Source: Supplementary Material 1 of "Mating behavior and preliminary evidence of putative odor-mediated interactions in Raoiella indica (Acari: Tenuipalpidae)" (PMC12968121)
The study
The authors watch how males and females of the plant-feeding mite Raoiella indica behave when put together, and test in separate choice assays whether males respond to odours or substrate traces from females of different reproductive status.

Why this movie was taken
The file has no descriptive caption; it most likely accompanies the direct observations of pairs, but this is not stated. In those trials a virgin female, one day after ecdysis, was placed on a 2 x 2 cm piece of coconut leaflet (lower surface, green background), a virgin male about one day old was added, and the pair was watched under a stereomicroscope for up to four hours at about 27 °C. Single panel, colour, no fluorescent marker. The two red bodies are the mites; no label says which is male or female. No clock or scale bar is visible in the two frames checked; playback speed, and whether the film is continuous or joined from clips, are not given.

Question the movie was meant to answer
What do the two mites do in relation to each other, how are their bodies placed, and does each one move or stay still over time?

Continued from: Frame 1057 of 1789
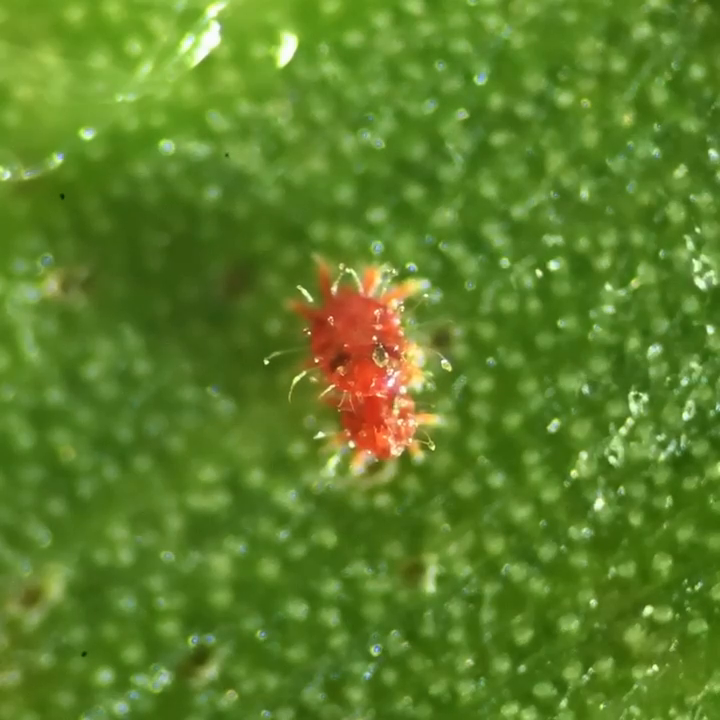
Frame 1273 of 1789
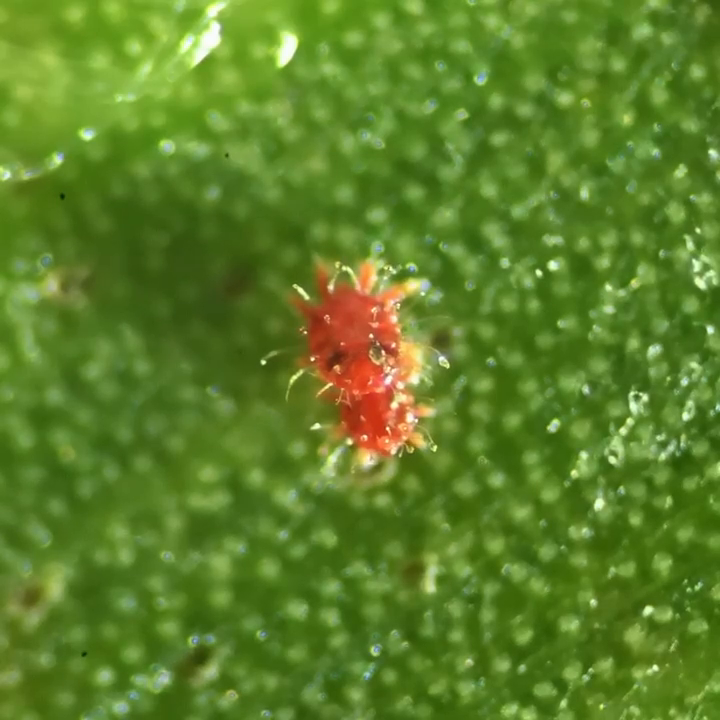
The probable male keeps his rear end bent upward behind the larger mite, but the tip does not reach her. It comes closest early on, folded forward over about half of the exposed part of his back, then settles back toward his hind edge in the second half, still lifted. He also swings: around mid-interval his exposed rear moves gradually sideways, by roughly a quarter of its visible length, into closer line with her body, then returns to its oblique angle. The setae on his back end up nearer one side, so he may also have rolled slightly.

The probable female barely shifts and keeps her legs spread, so the swing is mostly his. His near end stays under her rear margin, which suggests that he pivots about an anchored front rather than walking.

Such swaying and partial relaxing could be repeated attempts to align the aedeagus, or simply a balance adjustment. Her tolerance and his sustained bend strengthen the reading of a mating attempt over brief contact. Because the tip stays in view behind her margin throughout, genital union is not supported in this stretch.

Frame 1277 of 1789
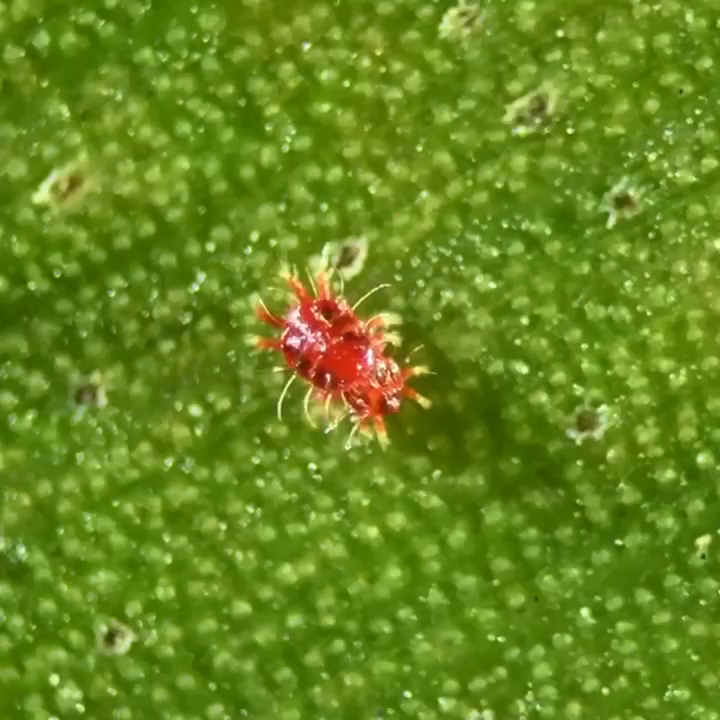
The smaller mite, probably the male, is again joined closely to the rear of a larger one, with more of his body hidden beneath her rear margin. The leaf marks, lighting and pair orientation all change at once, so this is almost certainly a clip join. The pair did not visibly turn or tighten its hold, and it may not be the same pair. After the join, neither mite visibly moves.

About four legs fan outward from his exposed end, two on each side. They match the hind legs exposed in the previous clip, so he probably still faces the female, with his front tucked beneath her. Between his darker flanks a strip of body now runs forward to meet her rear margin, which is probably his rear end folded over his back, reaching farther than it did before. The crowded setae leave some doubt, and a male facing away could look similar from above.

If the fold is read correctly, his aedeagus is close to her genital opening, and copulation becomes the best reading. Her body covers the junction, and neither coupling nor sperm transfer can be confirmed.

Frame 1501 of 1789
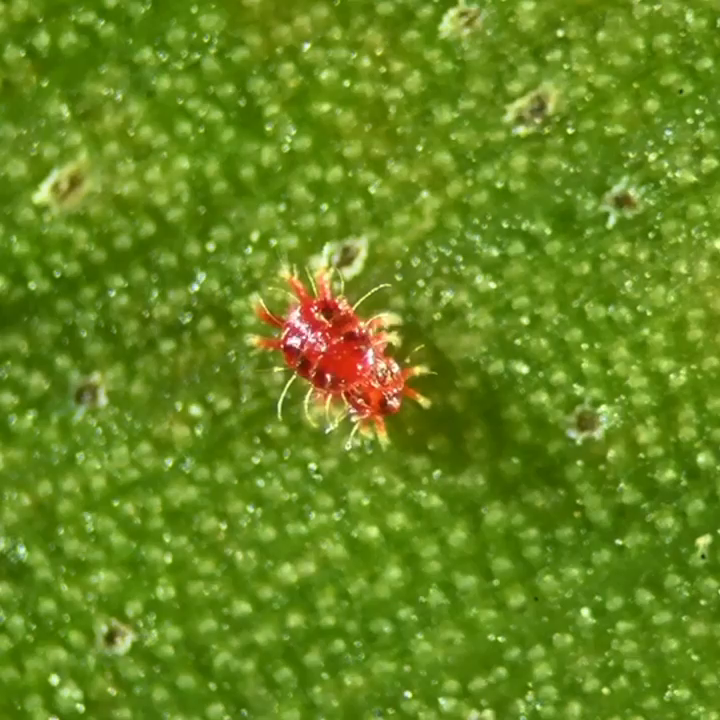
The pair holds its close rear-end union with no visible change, so the active search and positioning seen in earlier clips has no counterpart here. The smaller mite, probably the male, keeps the same part of his body hidden under the larger one's rear margin. He shows no measurable swing, slide or step, unlike his sideways sway in the preceding clip. The probable female keeps her spread stance, and even the leg tips and long setae of both mites stay in place. The stillness is so complete that a frozen image cannot be ruled out.

In mites generally, sperm transfer can require sustained coupling, so a quiet hold by both partners fits copulation better than exploratory contact. Guarding or rest remains possible. The legs that fan out from his exposed end are probably his hind legs, with his front tucked under her and his rear folded forward to her margin, and they do not step or brace. Her body hides any genital junction, so sperm transfer is still not shown.

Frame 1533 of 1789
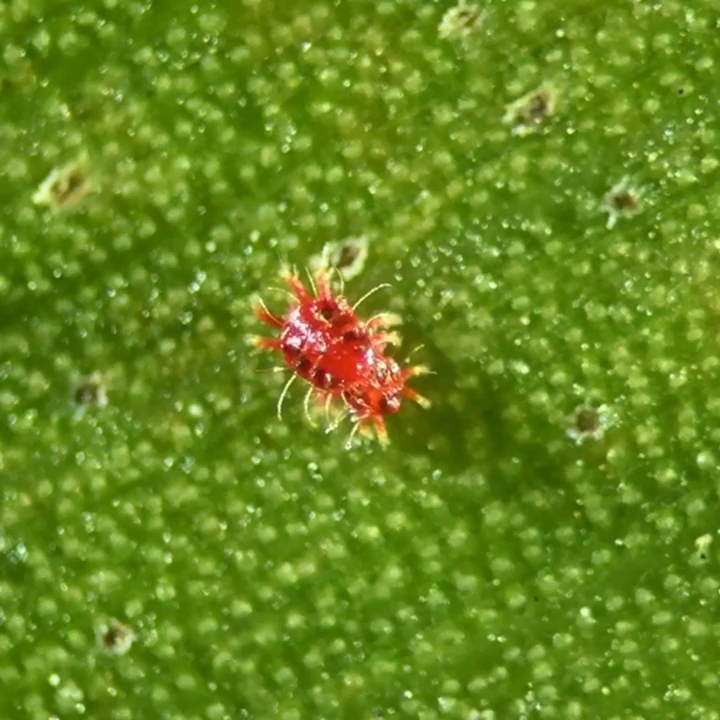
The pair stays locked in the same rear-end union, with no visible change. The smaller mite, probably the male, neither slides, sways nor draws his exposed end further under the larger one. The probable female keeps her spread legs in place, and the long setae of both mites hold the same positions against fixed leaf marks. The slight differences in texture on his exposed end are no larger than compression flicker, so they are not evidence of body pumping or leg movement.

This extends the quiet hold without adding a new phase: he does not withdraw and she does not walk off or dislodge him. That still fits sustained copulation, but because even the fine setae do not move, a held still image remains possible, and the stillness cannot be used to measure how long coupling lasts. The genital junction and any sperm transfer remain hidden.

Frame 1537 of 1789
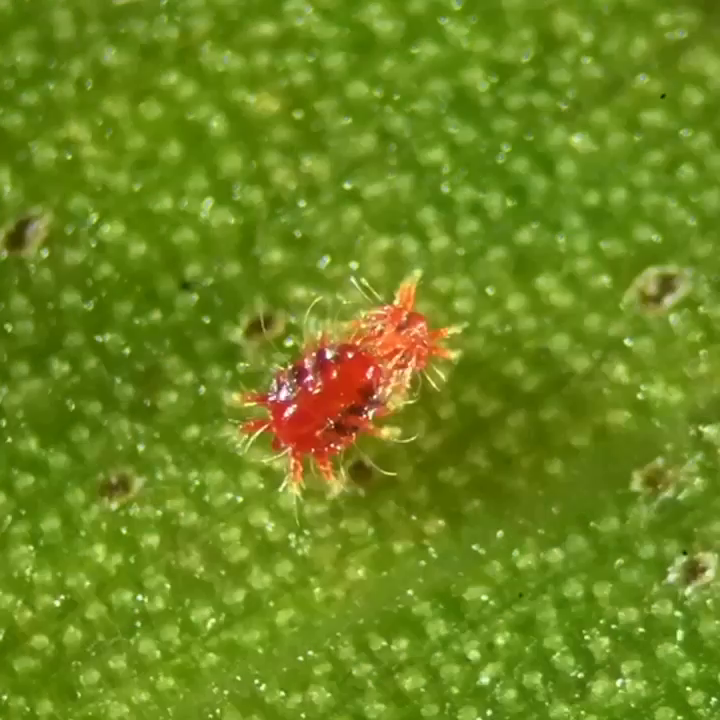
The pair is again in a rear-end union, but leaf marks, magnification and pair orientation all change at once, so this is almost certainly another clip join. The mites did not turn or partly separate in view, and this may be a different pair or another moment of the same mating. The few frames after the join show no clear movement.

More of the smaller mite, probably the male, is exposed here, with only his near end hidden at or under the probable female's rear margin. About four legs fan outward from his exposed end, two on each side, the arrangement his hind legs had in the earlier clips. A pale lobe with long setae lies over his back, and the setae point toward her. He therefore probably still faces the female with his rear end folded forward over his back, although the tangle of setae and her hind legs obscures the overlap.

This doubled-over posture would carry his aedeagus toward her genital opening and fits copulation, or its final stage, better than guarding. Coupling and sperm transfer remain hidden.

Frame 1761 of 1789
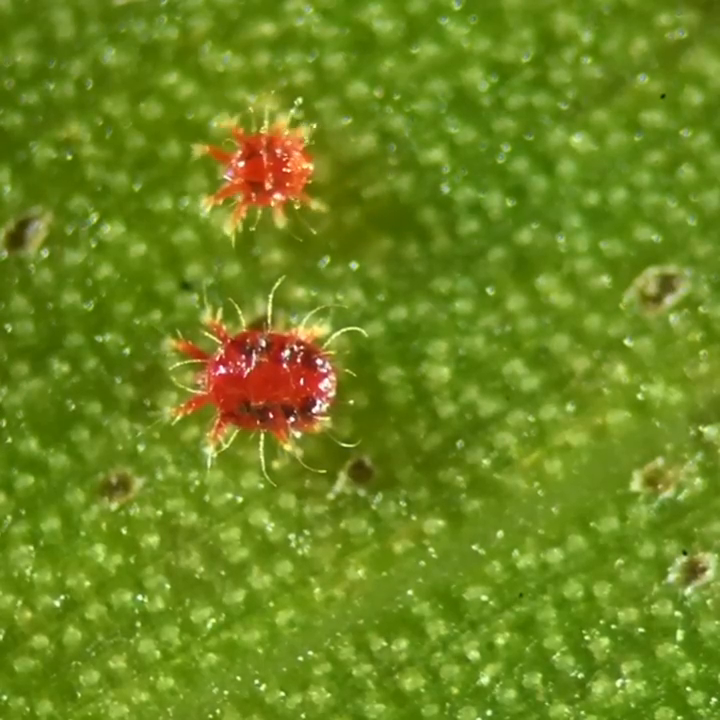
The rear-end union breaks and the mites part, with the probable male leaving first and backing out. The leaf marks stay fixed, so this is real walking within one clip. He draws clear of her rear margin early on, and open leaf soon separates the bodies. The legs that had fanned outward turn out to be his hind legs: as he withdraws, his front legs emerge on the side toward her, and his body turns by only about 40 degrees before he walks forward, roughly parallel to her. He had therefore been facing her.

His rear end was bent over his back, with its setae pointing toward her. Once he is free it unfolds backward into the normal trailing tip. This is the clearest sign in the movie of the flexed mating posture, relaxed as he leaves.

The probable female holds her stance while he detaches. She then swings round gradually and creeps forward by about a third of her body length, without turning to follow him. Neither drags the other, so any coupling released easily.

This fits the end of copulation, with his departure arguing against lasting contact guarding. An abandoned attempt remains possible, since sperm transfer was never visible. Fully exposed, he is clearly smaller, with a bluntly tapered rear, which supports his being the male.

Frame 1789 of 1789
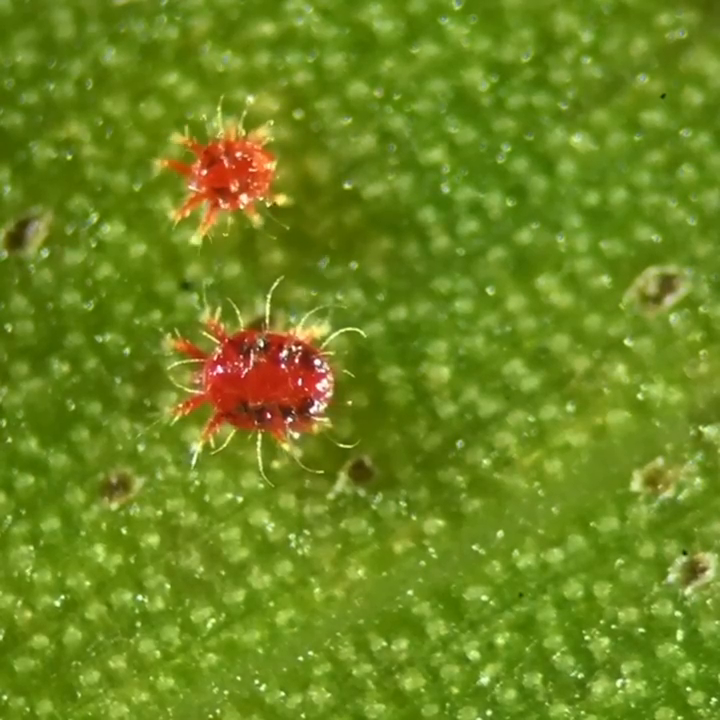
The smaller mite, probably the male, keeps walking independently after the separation, and the pair does not re-form. After a brief hold he steps steadily forward, with his legs changing position, and covers roughly 0.4 of his body length against fixed leaf marks. His path runs roughly parallel to the larger mite's body axis, with about one to one and a half of his body lengths of open leaf between them, so he neither returns to her nor heads directly away.

The probable female nearly stands still. One front leg on her far side reaches farther forward and her body creeps ahead very slightly, but she does not turn toward him.

His lack of renewed approach contrasts with the persistent contact in the first clips. It fits waning interest after copulation and gives no sign of close contact guarding, though an abandoned attempt would look the same. The movie ends too soon to exclude guarding at a distance or remating, and insemination remains unproven.

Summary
The movie shows a courtship-like encounter, a rear-end union and a separation in red palm mites, assembled from what are probably five clips. The smaller mite, probably the male, does most of the moving. From frames 1 to about 829 he stays close to the larger, probable female, facing her. He presses against her margin, backs off by frame 517 after she leans away, returns by 645, and then sidesteps round until he stands almost in line behind her rear by 801. This fits guidance by touch or cuticular chemicals, though neither cue is visible. She largely holds her place.

After a join before frame 833, a male is at a female's rear, partly beneath her. He curls his rear tip up over his back by about 940 and sways by 1273, but the tip stays in view behind her margin. The clips from 1277 to 1537 show a quieter, closer union in which his folded rear probably reaches her. Between 1537 and 1761 he backs out, his rear unfolds and he walks off; by 1789 the mites remain apart. In this haplodiploid species daughters require sperm, so copulation would matter, but sperm transfer was never visible.

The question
The movie answers this partly. It shows relative position and movement well: a mobile smaller mite moving from the flank to the rear of a mostly stationary larger one (frames 1–829), a rear-end union with the smaller mite facing the female and partly under her rear (833–1537), then separation, with the smaller leaving first and the larger turning and creeping forward (1537–1789). Frame 1277 best shows the union and 1789 the parted pair.

It does not establish sex, genital coupling or sperm transfer. The male's orientation is well supported in the first three clips and the last, where his hind legs stay outward as he backs away; it is inferred by resemblance at 1277–1533. He reaches her rear in view in the second clip, but joins hide how he gets beneath her and prevent timing, and the clips may show different pairs. The stillness at 1277–1533 could be a held image.

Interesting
1. The probable male works round from about 80 degrees off the female's long axis to within about 10 degrees of the line behind her (1–829), with a retreat on the way. He may be using contact cues to locate her rear. Confidence is moderate for contact guidance and low for chemistry. Males could be offered intact, solvent-washed and extract-recoated dead females, and males with covered front-leg tips could be tested.

2. His rear folds over his back but remains exposed behind her margin (about 940–1273), whereas in later clips it seems to reach her (1277–1537) and it unfolds after he leaves (1588–1657). The first may be an unsuccessful or preparatory bend and the second true coupling. Confidence is moderate for the bending and low for coupling. Continuous side-view filming, plus rapid freezing of joined pairs for electron microscopy, would show whether the tip engages.

3. He leaves first and does not return by the end, although he had returned after his earlier retreat. His interest may fall after mating, with little contact guarding. Confidence is low, since the attempt may have failed and the ending is short. Longer filming, re-pairing with the same or a new female, and checking for stored sperm or daughters would test this.

